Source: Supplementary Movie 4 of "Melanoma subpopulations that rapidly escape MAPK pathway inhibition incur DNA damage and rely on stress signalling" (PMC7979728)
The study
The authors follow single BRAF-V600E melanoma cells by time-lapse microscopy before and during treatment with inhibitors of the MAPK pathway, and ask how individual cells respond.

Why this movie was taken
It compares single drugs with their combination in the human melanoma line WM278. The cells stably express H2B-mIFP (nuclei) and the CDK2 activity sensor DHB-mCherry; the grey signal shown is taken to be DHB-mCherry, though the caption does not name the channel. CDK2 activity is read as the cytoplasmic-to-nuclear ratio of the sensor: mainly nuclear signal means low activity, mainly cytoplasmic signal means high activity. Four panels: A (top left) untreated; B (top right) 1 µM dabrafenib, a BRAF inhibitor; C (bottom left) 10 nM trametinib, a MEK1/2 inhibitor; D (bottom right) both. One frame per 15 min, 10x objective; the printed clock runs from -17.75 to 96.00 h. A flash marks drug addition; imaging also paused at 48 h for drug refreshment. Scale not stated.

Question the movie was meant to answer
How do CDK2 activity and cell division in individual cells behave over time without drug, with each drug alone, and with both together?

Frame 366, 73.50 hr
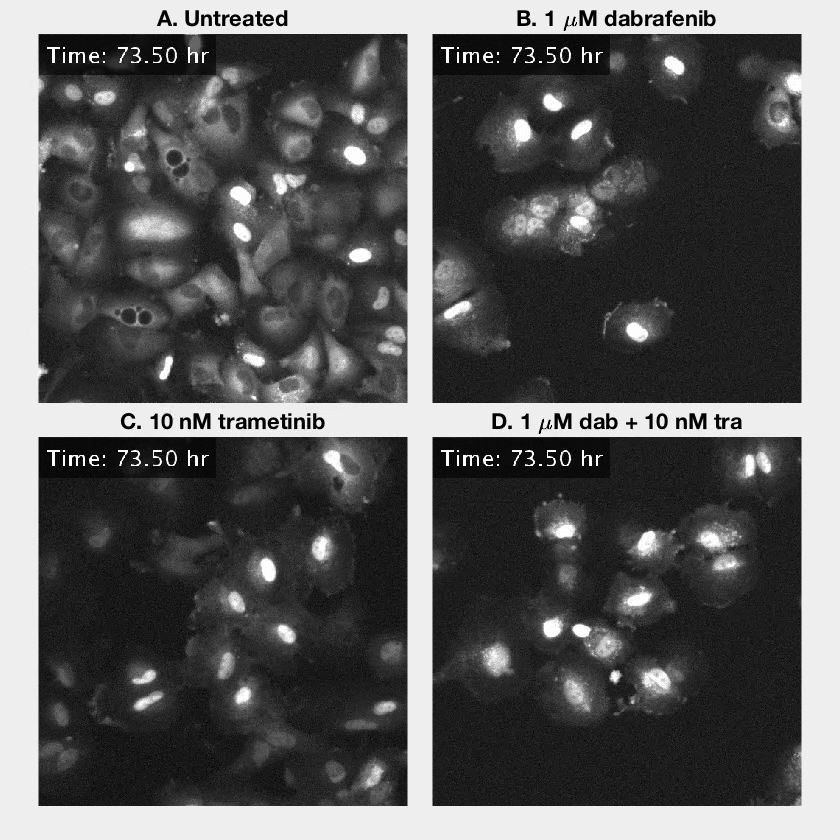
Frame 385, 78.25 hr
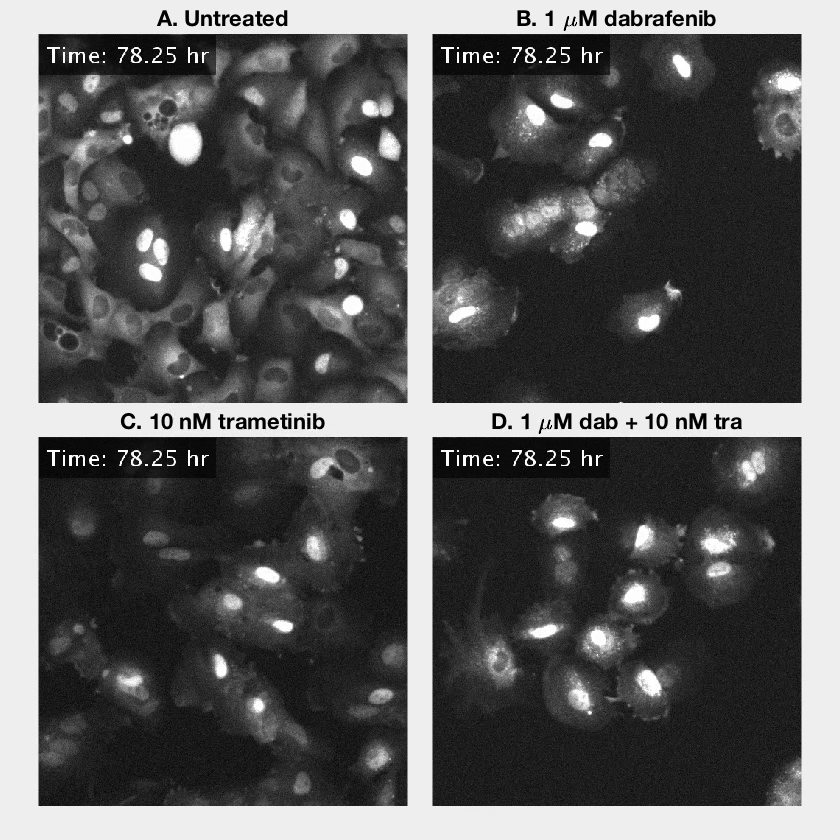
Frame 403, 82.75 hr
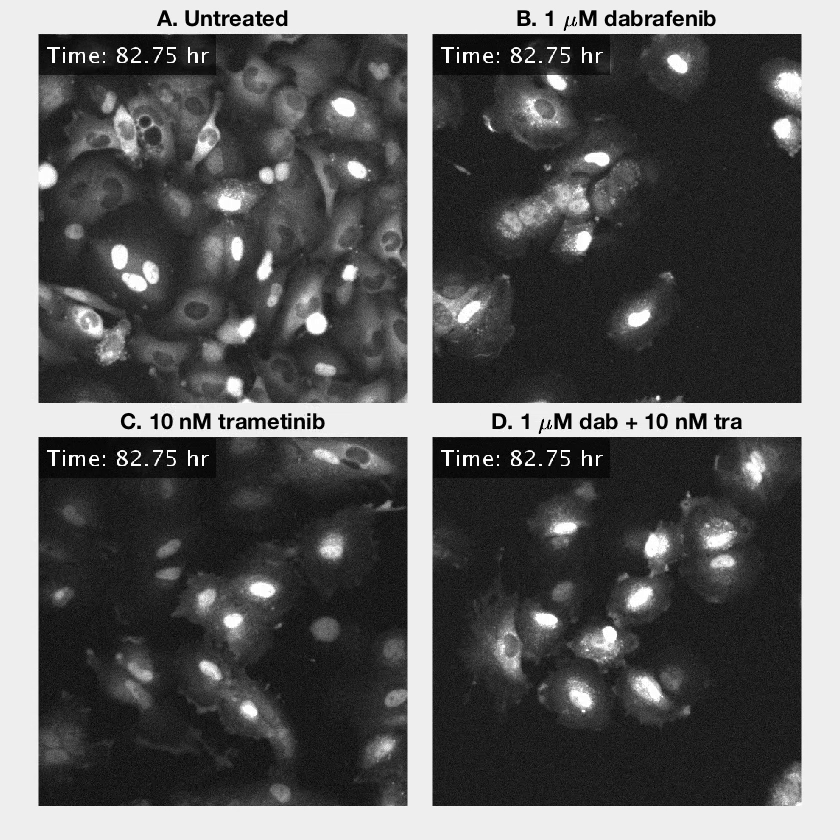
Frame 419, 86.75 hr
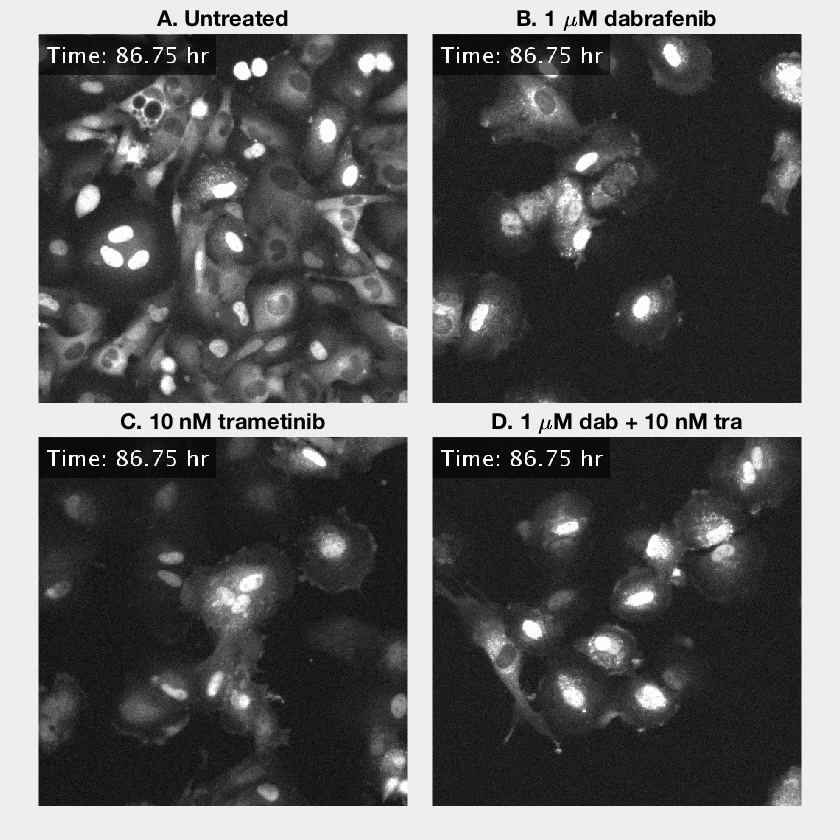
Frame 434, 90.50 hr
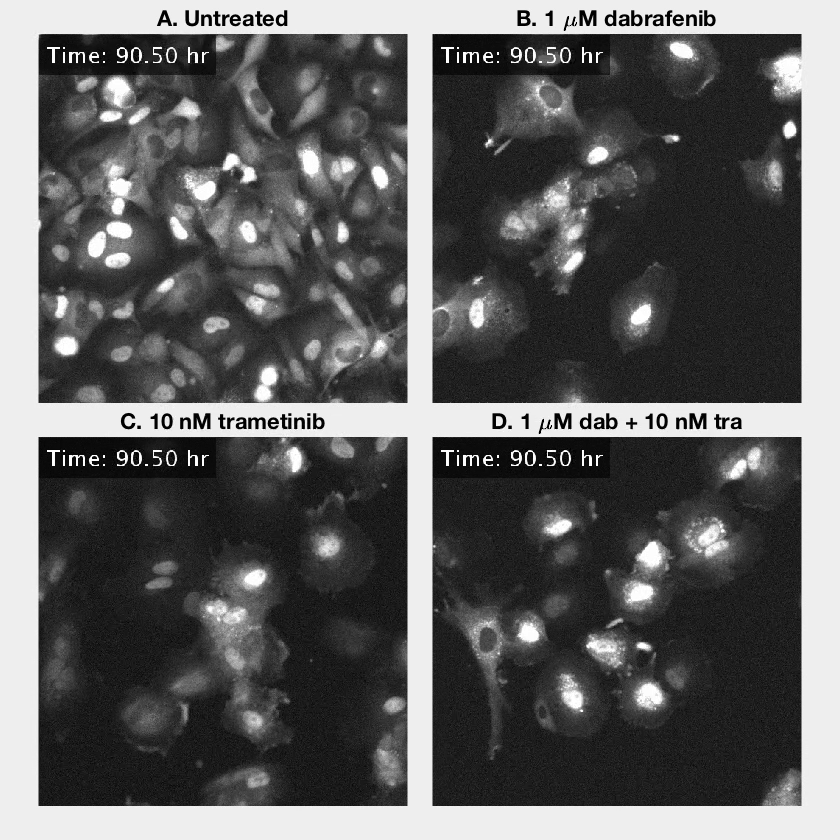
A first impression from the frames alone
Sole clear escapee under dual blockade holds high CDK2 for at least 18.5 h, grows branching processes and does not divide. Seen: the cell keeps DHB nuclear for about two days. Contrast weakens from 72.5 h, reverses by 77.5 h, and the nucleus stays dark to 96 h. Over the same period it extends long, branching processes, then partly retracts them and compacts. Its neighbours stay nuclear and rounded-spread. Established: sustained cytoplasmic DHB normally means S/G2. Inference: it may be in slow or stalled S/G2 (under-replicated or damaged DNA), or in a neural-crest-like dedifferentiated state in which shape change and CDK2 rise share a cause. Caveat: some untreated high-CDK2 cells also make long thin processes (about 40-44 h and 56.75 h), so the shape is not drug-specific; only its pairing with a long undivided high-CDK2 state stands out. It is one cell.

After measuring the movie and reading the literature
Drug-escaping cell looks like it nears division
One melanoma cell under two drugs switched its division machinery back on for about 18 hours and grew thin branches, but two untreated cells stayed on for comparable times before dividing and all five long or branched switched-on cells that could be followed went on to divide, so this one is most likely a normal escapee filmed shortly before division.

First, what cannot be tested: whether this cell divides. Filming stops at 96 h, and there is no DNA-damage or lineage marker.

The observation holds. After two days with a bright nucleus, the sensor moves out: the cytoplasm-to-nucleus index crosses 1 for good at 77.75 h, after a first darkening near 75.5 h, and reaches about 2.8 at 93.5 h. Filaments appear at 74-77 h, long branched processes follow, and in the last three to four hours the body compacts. One correction: the cell entered from the left edge at about 14.5-19.5 h.

The interpretation, that branching plus a long undivided CDK2-high state marks something unusual, is not supported. Two of two untreated WM278 cells followed to division held a cytoplasmic sensor for at least 14.5 h and about 25 h (17.5 h in the unambiguous part). Eighteen hours is not long for this line.

The shape is not special either. Five of five CDK2-high elongated or branched cells that I could follow divided: two star-shaped untreated cells, two elongated untreated cells and one elongated trametinib cell. The target's last frames resemble the star-shaped pair just before rounding: compact body, bright perinuclear ring, thin processes. Its late fall from peak resembles the two measured untreated cells and the escapee plotted in Movie 2, which then divides. Adhesion loss in G2 and retraction before division are known (PMC6122981).

Measurements against me: the target's branched phase lasted about 10 h, against 1-3.5 h in untreated cells and about 7 h in the trametinib cell. My five were chosen because visible, and one further stellate cell left the field. Newborn daughters also carry long processes with nuclear sensor, and A375 combination cells can be spindly while CDK2-low, so shape alone does not prove approaching division. These same facts also weaken any special link between shape and CDK2, as does a dabrafenib escapee that stays broad while CDK2-high from about 81 h.

My reading, about 75% likely, is an ordinary late escapee whose division falls just beyond the film. Damage-slowed G2 remains possible, since the authors report damage in dabrafenib-treated cycling cells. The paper reports 6% escapees for WM278 under the combination, and its heatmap shows rows turning on after about 70 h, some still high at 96 h; I found nothing on shape. What is left as new is only the length of one cell's branched phase.

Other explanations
(a) Slow or stalled S/G2 from replication damage (about 12%). For: the paper finds damage and lower EdU in dabrafenib-treated cycling cells; no mitosis seen; long branched phase. Against: elapsed time within the 2-cell untreated range; index still rising late; final compaction. Needed test (EdU, gamma-H2AX in this cell) cannot be run; not excluded.
(b) Dedifferentiated, neural-crest-like state coupling shape and CDK2 rise (about 8%). For: AXL-high/MITF-low escapee signature in A375. Against: NGFR protein lower in escapees; 4 untreated cells make long or branched shapes; 1 dabrafenib-only escapee, CDK2-high from about 81 h (ratio about 1.3-1.9) and undivided to 96 h, stays broad. Needed test (marker stain) cannot be run.
(c) Adhesion loss or early death, processes only retraction remnants (about 5%). For: thin filaments with end blobs at 77 h and a detached tip at 95 h. Against: smooth nucleus, intact body, no blebbing.
(d) Display, focus or tracking artefact: rejected.

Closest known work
PMC7979728 (source; read in passages and figures): same cells, drugs and sensor; late CDK2-high escapees under the combination are plotted; shape not treated.
PMC6122981 (opened), nearest for shape: adhesion complexes shrink in G2 and disassemble hours before mitosis, then cells retract and round. Same kind of pre-division remodelling; differs in HeLa/U2OS cells, no drug, no branched processes.
PMC3180434 (opened): BRAF-inhibited WM793 survivors become elongated; same drug class, but no cell-cycle sensor or single-cell tracking.
PMC7521479, PMC9106588 (abstracts only): retraction fibres and adhesion loss around mitosis.
Left as new: only the possible length (about 10 h) of the branched phase, in one cell.

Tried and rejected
First automatic track was off the nucleus through a crop-offset error; redone in a check. Automatic outline and process length leaked into neighbours; only its pictures are used. The dabrafenib escapee's track before about 81 h locked onto a bright neighbour and is not used. Searches in checks gave nothing close; a check was an invalid tool name. Shape as a certain sign of coming division: rejected, because newborn daughters also have long processes.

